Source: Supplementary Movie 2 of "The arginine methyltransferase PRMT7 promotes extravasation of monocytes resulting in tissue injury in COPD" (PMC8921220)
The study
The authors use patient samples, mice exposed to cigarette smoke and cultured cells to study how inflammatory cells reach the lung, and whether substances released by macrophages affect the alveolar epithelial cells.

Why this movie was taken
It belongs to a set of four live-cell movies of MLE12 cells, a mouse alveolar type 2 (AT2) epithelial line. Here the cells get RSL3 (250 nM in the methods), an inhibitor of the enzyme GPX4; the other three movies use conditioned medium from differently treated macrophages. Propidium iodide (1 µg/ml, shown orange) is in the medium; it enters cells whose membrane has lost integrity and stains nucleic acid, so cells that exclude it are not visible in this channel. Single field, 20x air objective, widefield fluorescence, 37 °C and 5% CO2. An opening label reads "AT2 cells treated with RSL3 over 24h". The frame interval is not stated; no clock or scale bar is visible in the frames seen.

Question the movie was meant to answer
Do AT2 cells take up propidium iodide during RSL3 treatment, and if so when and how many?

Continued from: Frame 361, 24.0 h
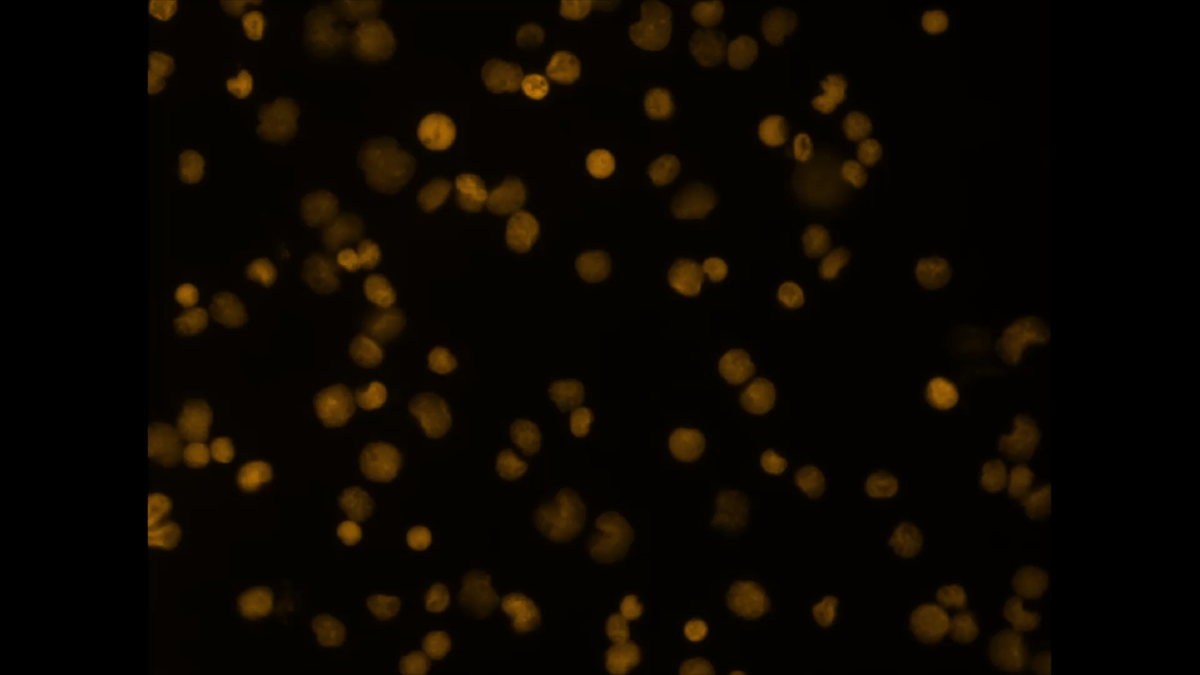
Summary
MLE12 cells, an alveolar type 2 line, rely on GPX4 to detoxify peroxidised membrane phospholipids. RSL3 removes that protection, and in other cells unchecked lipid peroxidation leads to membrane rupture. Propidium iodide reports only this last step, by staining the nucleic acid of cells that can no longer exclude it. The epithelium began with one clearly stained nucleus and changed little until about 4 h, a lag probably reflecting peroxide build-up against backup antioxidants. Death then accelerated: about twenty nuclei were stained at 5.3 h, forty at 6.4 h, nearly eighty at 8.7 h and a hundred at about 10 h. It slowed to roughly four cells an hour by 13.8 h and had almost stopped by 17 h. Deaths were scattered, without a front, but immediate neighbours often died together. Dead nuclei mostly stayed in place and widened and dimmed, probably as chromatin loosened. Either resistant survivors, spent drug or too few intact cells left could explain the plateau.

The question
Yes, cells take up propidium iodide during RSL3 treatment. Uptake clearly rises from about 4 h, is steepest from about 5 to 10 h and plateaus by about 17 h, with roughly 115 to 120 nuclei stained in the field at the end. The 0.0 h, 6.4 h and 13.8 h frames show the rise; 20.2 h and 24.0 h show the plateau. These times assume the label's 24 h span and need not start at drug addition; seven images precede the 0.0 h frame, and if the span covers them too, the onset falls nearer 5 h. The companion movie with medium from control macrophages shows background death that is later and smaller: at the same point as the 10.6 h frame it has about seven stained nuclei, and about fifty at the end. The early wave is therefore not simply what these cells do in culture. That medium is not a solvent control, however, and cell density is unknown, so RSL3 dependence is supported, not proven. The movie answers "if" and "when" clearly for this field, but "how many" only partly: intact cells are invisible, so the fraction killed is unknown. Without a ferroptosis inhibitor, it does not prove ferroptosis.

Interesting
First, nuclei shrink and then swell after they stain. In nuclei that could be followed, the typical area falls by about a quarter within an hour, is back to its starting size by about 2.5 h and more than doubles by 13 h, while total staining does not fall, so bleaching is not the cause of the dimming. This could reflect ion entry condensing chromatin, followed by decondensation or digestion. The sequence is fairly certain, its cause is not. A histone-tagged reporter, changed extracellular ions and nuclease inhibition would test it.

Second, at about a quarter of the dying sites, faint haze was present in the image before strong staining, and at a few an hour or more before; sites that never stained almost never showed it. Small lesions may leak dye before full rupture. In fibroblasts given RSL3, pores a few nanometres wide and a calcium rise come before bursting, and ESCRT-III repair delays death [PMC8167089]. Confidence is moderate, because light from neighbouring nuclei, defocus or autofluorescence could contribute. Faster confocal imaging with a calcium sensor and different-sized dyes, with ESCRT-III repair disabled, would test it.

Third, immediate neighbours stained together far more often than chance allows: nine touching or nearly touching pairs within one image step of each other, against about two expected if the same times were shuffled. Beyond about two nuclear widths there was no excess, and no wave crossed the field. Spread through membrane contacts, reported for ferroptosis in other cells [PMC11947162], or matched sister-cell sensitivity could explain this; the clustering is fairly certain, its cause is open. Lineage tracking, a lipid-peroxidation sensor and disrupted cell contacts, at different densities and with ferrostatin-1, would separate them.

